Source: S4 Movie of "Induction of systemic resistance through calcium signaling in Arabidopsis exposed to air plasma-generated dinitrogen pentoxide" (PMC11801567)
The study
The authors use an air plasma device to make three reactive gases, dinitrogen pentoxide (N2O5), NOx (NO plus NO2) and ozone (O3), expose Arabidopsis thaliana plants to them, and examine calcium signals, plant condition and defence-related gene expression.

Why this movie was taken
It is the O3 member of a set of whole-body exposures, alongside dry air, N2O5 and NOx. A three-week-old Col-0 plant expresses the calcium sensor GCaMP3 from the 35S promoter (green, brighter when cytosolic calcium rises). The gas, about 770 ppm O3 in air at 2 L/min, is blown onto the whole plant from a tube 10 mm away; O3 treatment lasted 10 s in the paper's other tests. Single panel, fluorescence stereo microscope, one image every 0.52 s. The printed clock (min:s) runs from -00:09 to 04:54; zero is presumably the start of exposure. No scale bar is visible in the frames supplied.

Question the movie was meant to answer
Does cytosolic calcium change in a plant exposed to O3 gas, and if so when, where and for how long, and does the plant's appearance change?

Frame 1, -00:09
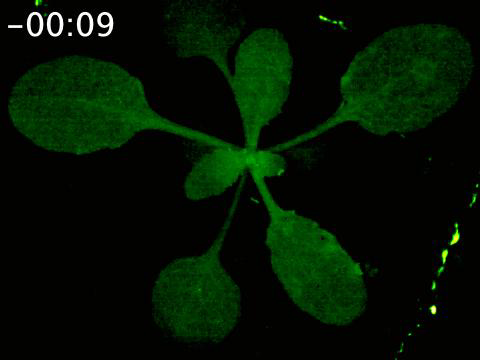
This three-week-old Arabidopsis rosette is at rest, its leaf cells holding cytosolic calcium low before the ozone arrives. Expanded blades on long petioles radiate from the shoot apex, where the youngest leaves are still growing. Plant cells normally keep cytosolic calcium near 100 nM by pumping it into the vacuole, ER and cell wall space, so opening channels lets it flood in within seconds. GCaMP3, driven by 35S in most tissues, brightens when it binds that calcium.

In other work, ozone enters mainly through stomata and breaks down in the wet cell wall into reactive oxygen species, which can trigger calcium entry and, at high doses, damage membranes. The experiment asks whether a strong ozone stream does this here, whether the rise begins in exposed blades or travels through veins and petioles, and whether leaves then lose turgor.

Nine seconds before zero, GCaMP3 is dim and fairly even across the blades, with no local flare or travelling front, and the leaves are spread flat, as turgid leaves are. The somewhat brighter centre probably reflects small, cytoplasm-rich young cells and overlapping tissue rather than higher calcium, since a single-intensity sensor cannot separate the two.

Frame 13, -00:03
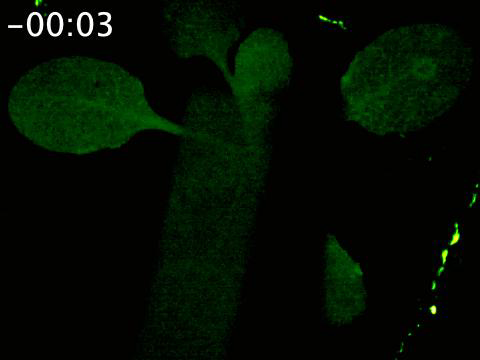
The rosette stays at rest while the gas tube is, probably, being positioned over it. From -00:09 to about -00:04, GCaMP3 shows no rise or travelling front in the blades, petioles or apex, so leaf cells are still keeping cytosolic calcium low. The baseline is quiet but not flat: the signal slips by about a tenth in the round leaf and a fifth in one large blade, most in its far half. That could be cells settling after the imaging light came on, or slight bleaching, and any later fall must be judged against it.

By -00:03, the object hides the apex, the youngest leaves, a whole rounded leaf and much of another. These tissues have not lost their calcium signal or withered; they simply cannot be read, and the faint glow across the centre is not a calcium wave.

The blades still in view remain dim and hold their positions. That matters because touch and air movement can themselves raise calcium in Arabidopsis leaves. No such response is visible in the exposed blades, but one beneath the tube cannot be excluded, and the frames do not show whether gas is already flowing.

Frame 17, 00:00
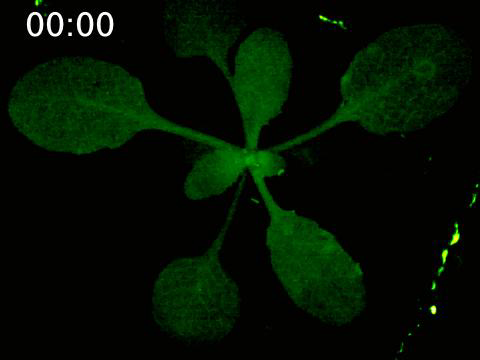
The rosette still shows no calcium response as the tube withdraws. Once uncovered, the apex and youngest leaves carry about the same GCaMP3 signal as at -00:09, with no flare or spreading front in blades, petioles or veins. The rounded leaf, still dim at -00:01, regains its even signal as the tube's remaining shadow clears, so this is not calcium entry. This also makes a strong touch or airflow response under the tube unlikely, at least one lasting until now. The blades stay flat, so leaf cells have kept their turgor.

The tube is out of view, but it could still be delivering gas from beside the plant, so the frames alone do not show whether zero is the start of exposure.

If ozone has begun to arrive, the quiet is probably a lag: the gas must enter stomata and generate reactive oxygen species in the cell wall before channels open. In other work ozone forms such species in the apoplast and raises calcium in guard cells (PMC8231235).

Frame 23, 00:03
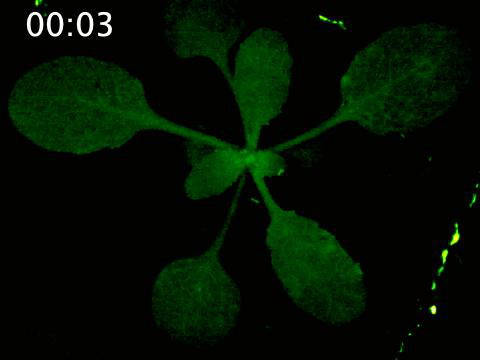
Leaf cells across the rosette still hold cytosolic calcium low three seconds after zero. GCaMP3 stays dim in the expanded blades, petioles and apex, with only frame-to-frame flicker and no lasting flare or front along a vein. The faint ring in one upper blade was there from the first frame and weakens by 00:03, so it is not an expanding calcium source.

The blades do not move in this interval, so there is no sign yet that a gas stream is pushing them, nor of wilting. A faint, out-of-focus glow appears at 00:02 beyond the tip of the round leaf. It looks like the tube seen before zero, so gas is probably being directed at the plant from that side, which fits zero as the start of exposure.

If ozone is arriving, its uptake and oxidative chemistry have not yet produced detectable calcium entry, and any mechanical stimulus is still too weak or too recent to do so.

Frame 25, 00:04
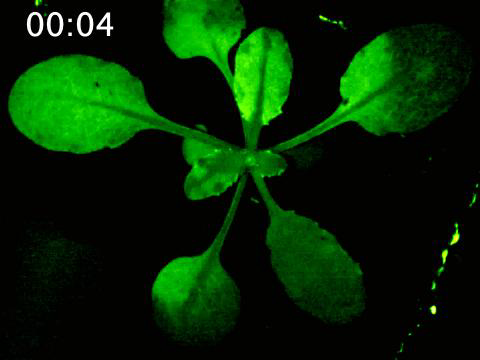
Calcium is now flooding into the cytosol of leaf cells across much of the rosette, the first clear response, about 3.6 s after zero. GCaMP3 rises first in separate patches: one margin of the round leaf, the basal flank of one large blade, the base of another, and a partly hidden central leaf, perhaps a cotyledon. About half a second later, another large blade and a smaller leaf brighten almost throughout. The faint glow of the tube passes beside the round leaf in the same second, so gas is probably reaching the plant now.

Vein-borne calcium waves in other Arabidopsis work travel at about 0.06-1 mm/s (PMC9586480), probably too slow to fill a whole blade this fast, and here the midribs lag behind the lamina. Cells therefore probably respond to a stimulus reaching them directly, perhaps ozone through lamina stomata. In the dry-air movie of the same set, leaf signal stays flat over the same seconds, so airflow alone is an unlikely cause.

One leaf and the far half of another remain dim, suggesting uneven exposure or sensitivity. The blades stay flat, with no visible turgor loss.

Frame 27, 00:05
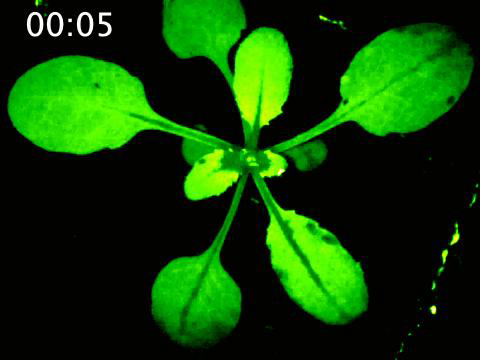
Calcium entry has now recruited nearly the whole rosette within about one second. The blade that stayed dim at 00:04 brightens in patches along both halves of its lamina, then almost throughout, so it was late rather than insensitive. Another large blade fills from base toward tip, leaving only its far rim dim. The round leaf also fills toward its tip, though the tube passing over its far half hides the exact order there. Near-simultaneous starts in separate leaves still favour a stimulus reaching each lamina directly, such as ozone spreading outward over the plant. Relay from cell to cell probably adds little, because local calcium waves in other Arabidopsis work move only about 10 µm/s (PMC9586480).

The youngest leaves are informative: GCaMP3 rises several-fold in their outer laminae but only slightly at their bases. Stomata form from tip to base in Arabidopsis leaves (PMC12325319), so the bases probably have fewer working stomata and air spaces for gas entry. Midribs and petioles also lag, and a few marginal patches remain dark, perhaps where stomata are closed. Shading or lower sensor levels could contribute. The blades remain flat, so calcium rises before any visible turgor loss.

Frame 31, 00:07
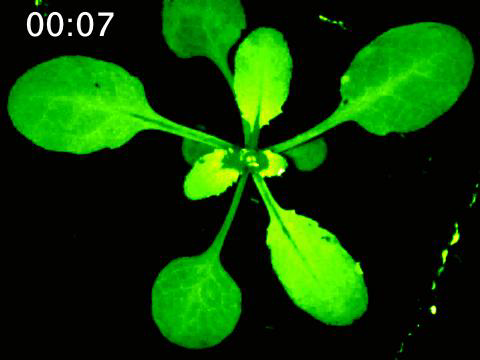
Calcium entry now reaches the tissues that lagged, while the older laminae have already passed their peak. In the round leaf and the large blades, the dim midribs fill within about two seconds, and a branching vein network then stands out as the surrounding lamina fades slightly. The vein-associated cells therefore respond later than the lamina, which argues further against veins as the initial route. The lamina's decline probably reflects calcium pumps and closing channels beginning to outpace entry.

In the large toothed blade, the dim midrib narrows from its flanks and shortens from tip to base, and the petiole edges brighten. This could be relay from neighbouring lamina cells, or slower ozone penetration into thicker tissue with fewer stomata. Most marginal dark patches also shrink, so they were mainly late rather than unresponsive, as closed stomata might have suggested.

The younger laminae stay strongly bright above their still-dim bases, perhaps through stronger or longer calcium entry, or more sensor. The blades remain flat.

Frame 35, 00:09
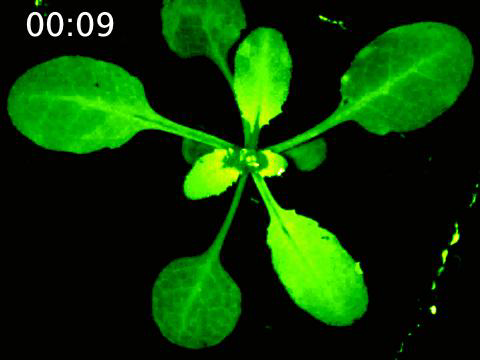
The older laminae are now clearing cytosolic calcium while their midribs stay higher, so the response has split by tissue. In the round leaf and the two largest blades, GCaMP3 falls steadily across the lamina and along the finer veins, leaving the midrib as the main bright track. This probably reflects later entry and slower removal along the midrib, though its thicker tissue may also contribute signal. If zero is the start of a 10 s exposure, the decline begins with ozone still flowing, which would point to channels closing and pumps catching up rather than loss of the stimulus.

Leaf age seems to matter too. The oblong younger leaf fades from its tip and upper flanks while its base stays bright, matching the tip-to-base order of maturation. The toothed blade has only just passed its peak and the youngest laminae hold almost steady. The toothed blade's dim midrib shortens further toward the petiole, and the dim zone at the youngest leaf bases begins to shrink from its outer edge, so calcium is slowly reaching these least mature cells. The blades stay flat.

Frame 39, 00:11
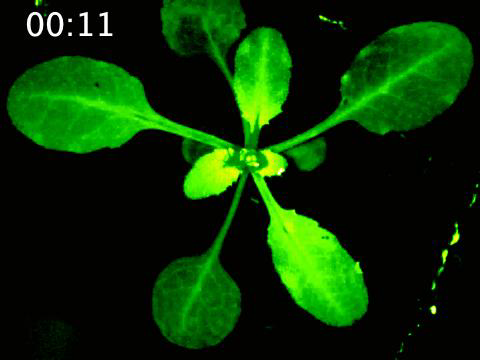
The toothed blade has now entered the recovery that the older leaves began about four seconds earlier, so its sustained brightness at 00:09 reflected a later decline. GCaMP3 falls between the veins on both flanks, while its formerly dim midrib fills almost to the petiole and becomes the brightest track. Repeating the same sequence in a younger leaf suggests a shared programme paced by leaf age, with pumps clearing lamina calcium before midrib calcium.

The oblong leaf keeps fading toward its bright base, and the older laminae dim further. Clearance is patchy: one basal flank of a large blade darkens most, with sharp edges near veins, perhaps where veins divide the internal air spaces. Fine bright points remain there, possibly trichomes or single cells still holding calcium. The youngest laminae barely fall.

If exposure lasted 10 s from zero, it has just ended, yet the decline shows no obvious break. The blades stay flat.

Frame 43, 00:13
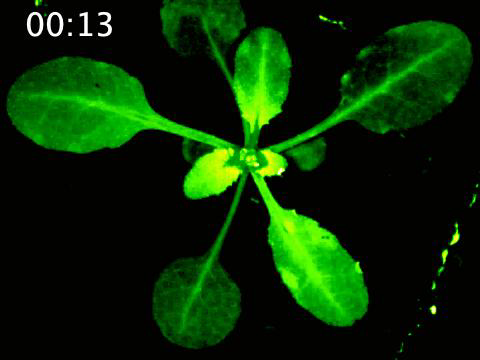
Leaf cells keep clearing calcium while midribs and petioles hold it, so the tissue contrast from earlier sharpens. GCaMP3 falls through the round leaf and large blades, and in the toothed blade the lamina fades until its midrib stands out clearly. The oblong leaf's upper flanks dim further, while the youngest laminae change little.

Discrete marginal patches resist the decline, both in the toothed blade and beside the darkest flank of a large blade. Some may be late responders, like the marginal areas that lagged at 00:05, still early in the same programme; hydathodes at leaf teeth are another possibility.

That darkest basal flank is now nearly black, as is the base of the partly hidden upper leaf. I credited its darkening to calcium clearance, but if the signal has dropped below rest, pumps alone are an unlikely explanation. Cytosolic acidification, which dims GCaMP3, oxidative damage to the sensor, or membrane leakage could contribute. The blades show no clear wilting.

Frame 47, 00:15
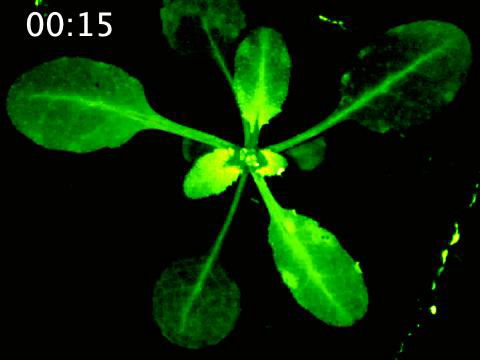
Sensor signal is now collapsing across more of the oldest tissue, beyond what recovery alone easily explains. In the large blade with the near-black basal flank, the opposite flank also drops from an even glow to a dark, speckled field, while its tip fades more gently. A partly hidden older leaf beneath the centre darkens too. A basal flank and a hidden central leaf were among the first to brighten at 00:04, so the most heavily dosed tissue may both respond first and lose signal first, which fits acidification, sensor oxidation or leaking membranes.

The remaining fine points are probably scattered cells or trichomes that still hold functional, calcium-bound sensor. Marginal patches, midribs and petioles persist, so the loss is confined to lamina between veins. The round leaf fades to a fine vein mesh and the toothed blade dims further, while the youngest laminae barely change. If exposure lasted 10 s from zero, these changes are continuing without the gas. The blades remain flat, so any membrane damage has not yet become visible wilting.

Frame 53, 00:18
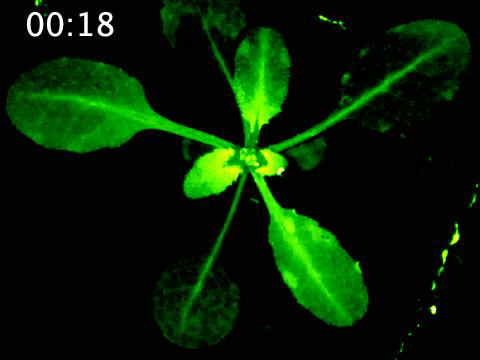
The oldest laminae keep losing GCaMP3 signal, while the youngest expanding leaf starts to recover at its tip. There, a dim zone spreads from the tip toward the still-bright middle, extending the tip-first decline seen in the oblong leaf. That fits more mature tip cells responding and clearing calcium earlier. Its base does the opposite and still brightens slightly, so calcium is still rising in the least mature cells.

In the round leaf, lamina near the petiole darkens until little but a faint vein mesh shows, so the near-black state now probably includes a third old leaf. In the large blade already losing signal, both flanks are almost dark and the fade reaches farther toward the tip. Its marginal patches weaken too, so they were delayed rather than spared. The opposite large blade dims more evenly, leaving fine points, and the toothed blade loses a little more signal between its veins.

Midribs and petioles retain signal, so loss still centres on gas-exchanging lamina, consistent with local oxidative injury or acidification. No clear wilting is visible; slightly retreating margins could simply be fading edges.

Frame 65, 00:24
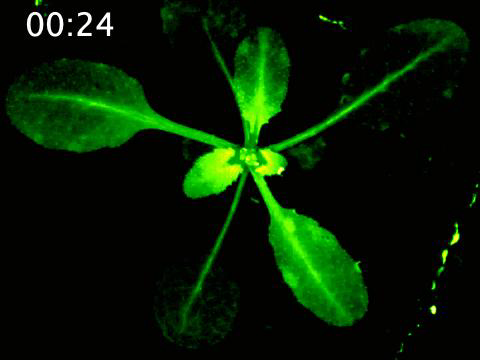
The fast lamina response is giving way to a slower phase in the conducting tissue: as laminae keep dimming, GCaMP3 in several midribs and petioles stops falling and begins to climb again. In the blade that darkened base-first, the petiole and proximal midrib gain about a tenth, and part of the other large blade's midrib turns upward too. Calcium is probably re-entering vein-associated cells, perhaps in response to signals from the failing lamina around them.

That other blade loses lamina signal unevenly, most on one distal flank, leaving fine points, while tissue near the petiole stays bright. The opposite blade darkened base-first and is only now losing its tip, so leaf maturation cannot alone set the order in old leaves; local ozone dose or stomatal opening probably matters too.

In the round leaf even the vein mesh has almost vanished, but its midrib and petiole still glow, so functional sensor persists there. The toothed blade's marginal patches become harder to tell from the fading lamina.

The youngest leaf bases, dim at 00:05, continue to fill. No blade visibly collapses, so calcium clearance, acidification and early membrane damage remain hard to separate.

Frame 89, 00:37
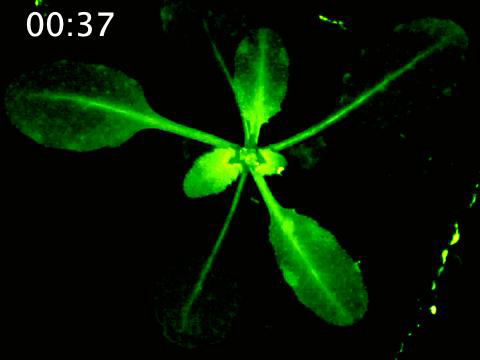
A second, slower calcium rise is now spreading through midribs and petioles while the laminae fade. In the large blade with the brighter base, GCaMP3 in the petiole climbs by about a quarter; in the base-first darkened blade the proximal midrib peaks at about 00:31 and the signal grows toward the shoot apex. The petioles of the toothed and oblong leaves rise too. Farther out, distal midribs fade, so the rise is moving out of the blades toward the rosette centre. This is what vein-borne signalling from stressed lamina could look like, whereas the first response began in the lamina itself.

The round and upper hidden leaves' petioles dim instead. The round lamina, almost invisible even along its veins, still suggests acidification, damaged sensor or leaking cells.

The two youngest leaves dim from their tips while their bases slowly fill. The oblong leaf's upper lamina darkens unevenly between midrib and margin. In the toothed blade, a marginal patch stands out as its surroundings fade; it may hold calcium longer or have received less ozone.

One large blade's upper margin draws in, narrowing the blade by about 6% since rest even where the edge still glows, possibly early curling or water loss.

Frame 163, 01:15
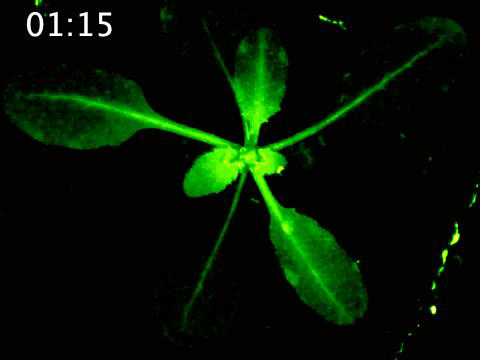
The second calcium rise peaks in the petioles, late and close to the shoot apex. In the blade that darkened base-first, GCaMP3 near the apex is highest at about 00:53; in the toothed leaf's petiole at about 01:04; in the blade with the brighter base at about 01:10-01:15, some 50% above its low point at 00:22. The midribs peaked earlier, so the signal has moved from blades toward the centre over tens of seconds, slow enough for vascular or cell-to-cell transport.

The youngest leaves' dim basal zone largely fills, and the apex brightens steadily. Calcium has therefore reached the least mature cells last, perhaps through this incoming signal or through slow gas penetration, while their tips fade.

In the larger laminae, signal drains slowly between the veins; the toothed blade's marginal patch and small ones near the oblong leaf's tip persist. The round lamina stays almost invisible although it was visible at rest, and calcium clearance alone should stop near the resting level, so sensor damage, leakage or lasting acidification looks more likely.

The blade with the brighter base is now about 13% narrower than at rest, including along margins that still glow, which suggests curling or early turgor loss rather than fading alone.

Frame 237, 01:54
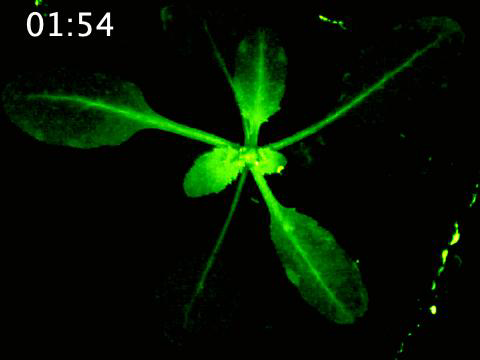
The second calcium rise is subsiding: the bright petioles of the toothed leaf and of the large blade with the brighter base lose some 10-15% of their GCaMP3 signal over these 39 s. A rise and fall in place fits a calcium transient better than a lasting change in the tissue. The youngest leaf bases stay bright and the apex still edges upward, so the least mature cells have not begun to clear calcium.

The laminae dim gradually. In the large blade, GCaMP3 drains further from the distal half, leaving scattered points. The toothed blade and the oblong leaf's distal half dim between their veins, and the toothed blade's marginal patch and basal midrib spot fade in place rather than spreading, so they look like slow-clearing tissue, not sources of new waves.

The round lamina does not recover, and the last rim of the opposite old blade dims, adding to the case for lasting sensor loss or cell damage there.

The blades keep narrowing: the large one is now about 18% narrower than at rest and one flank of the toothed blade draws in. This movement begins after the main calcium peak and probably reflects margin curling or falling turgor, since no leaf collapses.

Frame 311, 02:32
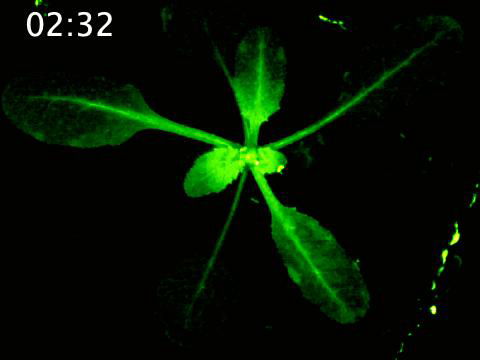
The petioles continue to come down from their second calcium rise, and the laminae fade only slightly. In the large blade with the brighter base, GCaMP3 in the petiole falls by roughly a sixth more. The toothed blade dims unevenly between lateral veins, leaving dim and brighter compartments; its basal midrib spot softens and its marginal patch weakens in place, as expected if these cells are slowly clearing calcium. The larger young leaf fades slightly toward its tip and faint veins begin to show, a milder, later version of what older leaves did within seconds, while the apex holds its signal.

The round lamina shows a very faint, speckled outline, but it is no brighter than at 01:54, so there is no evidence that its cells are regaining sensor signal.

Blade movement is now one of the clearer changes. The large blade has narrowed by about 22% since rest, mostly from one margin, while its tip reaches slightly farther out. That combination suggests the margin is curling or the leaf is tilting as turgor shifts, rather than simple shrinkage. The other leaves change less, and none collapses.

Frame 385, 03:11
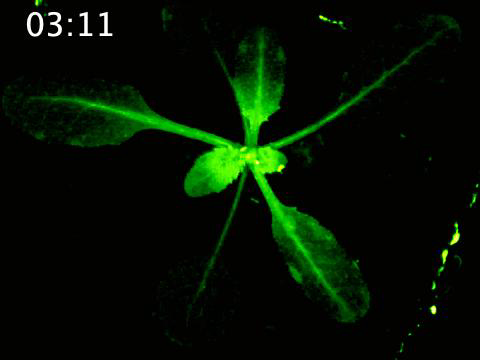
The rosette's calcium signals are now nearly steady, and the main change is still the slow narrowing of the blades. The large blade with the brighter base is about a quarter narrower than at rest, and one flank of the toothed blade has drawn in visibly. Margins that still carry GCaMP3 signal move inward, so curling or early water loss fits better than fading, though no leaf has collapsed.

The darkening that makes the toothed blade's marginal patch stand out is not good evidence of injury around it. It comes abruptly at about 02:48, together with a drop in the dim distal tissue of the large blade, and cells in separate leaves are unlikely to lose calcium in the same instant, so this is probably an imaging change. The patch itself fades slowly, as clearing tissue would; an area spared by closed stomata remains possible.

The petiole of the large blade falls a little further from its second rise. The youngest leaf loses slightly more signal at the tip and stays bright at the base. The round lamina remains only a faint speckled outline, so recovery is unsupported.

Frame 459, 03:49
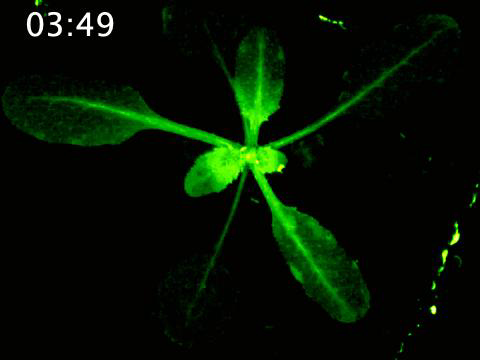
The rosette holds nearly steady, and no tissue convincingly regains calcium signal. The dark distal lamina of the large blade and the toothed blade's flank do look brighter than at 03:11, but both jump together at about 03:16, back to almost the level of 02:32. A change that sudden, in separate leaves, reflects the end of an imaging dip rather than calcium, pH or redox recovery. Compared with 02:32 these laminae have hardly changed, which suggests that most have finished clearing or losing their signal.

The toothed blade's marginal patch remains distinct but dims, as slow-clearing tissue would. The larger young leaf keeps fading at its tip while its base and the apex stay bright, so the youngest cells alone still show a prolonged rise, through lingering calcium or dense sensor.

The large blade is about 27% narrower than at rest, and its margin has not returned to its resting position, so the retreat is real movement, probably curling or reduced turgor, not fading. The round lamina's outline remains very faint.

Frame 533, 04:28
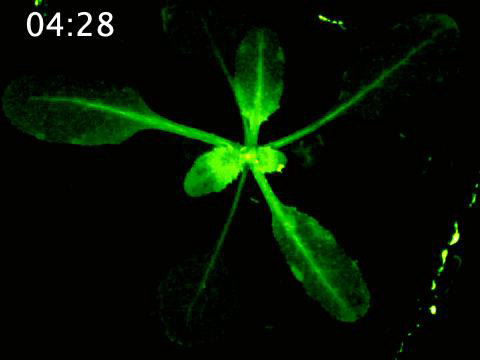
The rosette is close to a plateau in both signal and shape. In the large blade with the brighter base, the distal lamina looks darker and more speckled at 04:28, but this is a dip of a few seconds shared with the toothed blade, so it says little about calcium. The midrib, basal lamina and small marginal patches stay brighter than their surroundings, and the toothed and oblong leaves keep their marginal patches, so slow clearance and local sparing from ozone both remain possible.

The youngest leaf fades very slightly at its tip; its base and the apex stay bright. A faint vein mesh becomes a little easier to see in the round leaf, which could mean that some vein cells regain signal. Dust beside the plant brightens too, so a rising background is as likely. The round lamina stays far below its resting level more than four minutes after the response began, which favours lasting sensor loss or cell injury there.

Blade narrowing has almost stopped: the large blade remains about 28% narrower than at rest. The leaves have therefore settled into a new position without collapsing.

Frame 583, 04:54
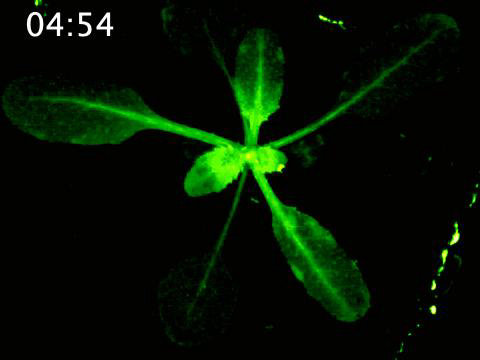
The rosette has nearly reached a plateau: over these last 26 s GCaMP3 changes little beyond flicker. The large blade with the brighter base keeps its midrib and basal lamina above a dim, speckled distal half, and the marginal patches of the toothed and oblong leaves persist, so slow clearance and local sparing remain unresolved.

Taken together, this plant raised cytosolic calcium about 3.6 s after zero, lamina first and midribs later. Older laminae began falling within seconds. A second, slower rise then ran through midribs and petioles toward the apex between about 00:22 and 01:15, and the youngest leaf bases filled over about the same time and are still bright at the end. Near-simultaneous starts in separate leaves suggest direct stimulation, and the dry-air movie shows no such burst, so ozone rather than airflow is the likely trigger.

The round lamina remains a faint outline, well below its resting signal, which favours sensor loss or cell injury over calcium clearance alone. The large blade is about 28% narrower than at rest and the toothed blade about a fifth, so margins have curled or turgor has fallen, although no leaf has collapsed by 04:54.

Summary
Arabidopsis leaf cells keep cytosolic calcium low by pumping it out, so opening channels raises it within seconds, which GCaMP3 reports. The rosette was dim at -00:09. About 3.6 s after zero calcium rose in separate patches, and by 00:05 it had risen through nearly all laminae, while midribs and young leaf bases lagged. Near-simultaneous starts in separate leaves suggest direct stimulation, probably ozone entering through stomata, rather than a vein-borne wave.

Midribs filled around 00:07 as older laminae passed their peak. Older laminae fell fastest; by 00:15 one large blade and much of the upper hidden leaf were dark and speckled, and the round leaf followed by 00:24. A second, slower rise then ran through midribs and petioles toward the apex, starting near 00:22 and peaking between about 00:30 and 01:15. The dim young bases filled gradually from about 00:07 to 01:35 and stayed bright, which sensor abundance alone cannot explain. Meanwhile several blades narrowed.

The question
Largely answered for this plant. Calcium clearly changes: GCaMP3 is low at -00:09, rises 3.6 s after zero and is near-global at 00:05. Laminae brighten first, then midribs, then young bases. Older laminae stay high for only seconds, petioles rise a second time for about a minute, and young bases remain raised at 04:54, so the full duration is not captured.

Appearance changes too. One large blade is about 6% narrower at 00:37, 18% at 01:54 and 28% by 04:28, then stable; the toothed blade loses about a fifth of its width. Margins that still glow move inward, so fading is not the explanation; no leaf collapses. In the dry-air movie no early burst occurs, only a slow, modest brightening over minutes, and measured leaf widths hold, which supports ozone over airflow, with one plant per condition. Zero is presumed to start exposure; a tube-like glow beside the plant at 00:02-00:04 and last at 00:11 fits about 10 s of gas.

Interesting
1. Old laminae, especially the round leaf, end below their resting signal. Acidification, sensor oxidation or leaking membranes could cause this; calcium clearance alone is unlikely. I am confident of the drop, not its cause. Test with a ratiometric calcium sensor, a pH sensor, a calcium-insensitive fluorescent protein and a membrane-integrity dye.

2. Two phases differ in route. The first starts in lamina, with midribs following, and fits gas entry through mature stomata. The second moves along midribs and petioles toward the apex over tens of seconds and fits a vein-borne signal. Confidence in the order is high, in the mechanisms moderate. Test by closing stomata with abscisic acid (first phase) and with *glr3.3 glr3.6* mutants, which weaken vein-borne calcium signals (second phase).

3. Blades narrow over minutes, after the calcium peak. This could be early turgor loss or margin curling; one view cannot separate shrinkage from tilt. Confidence in the movement is high, in its cause low. Test with bright-field side views, ion leakage and water-content measurements over hours, alongside dry air.

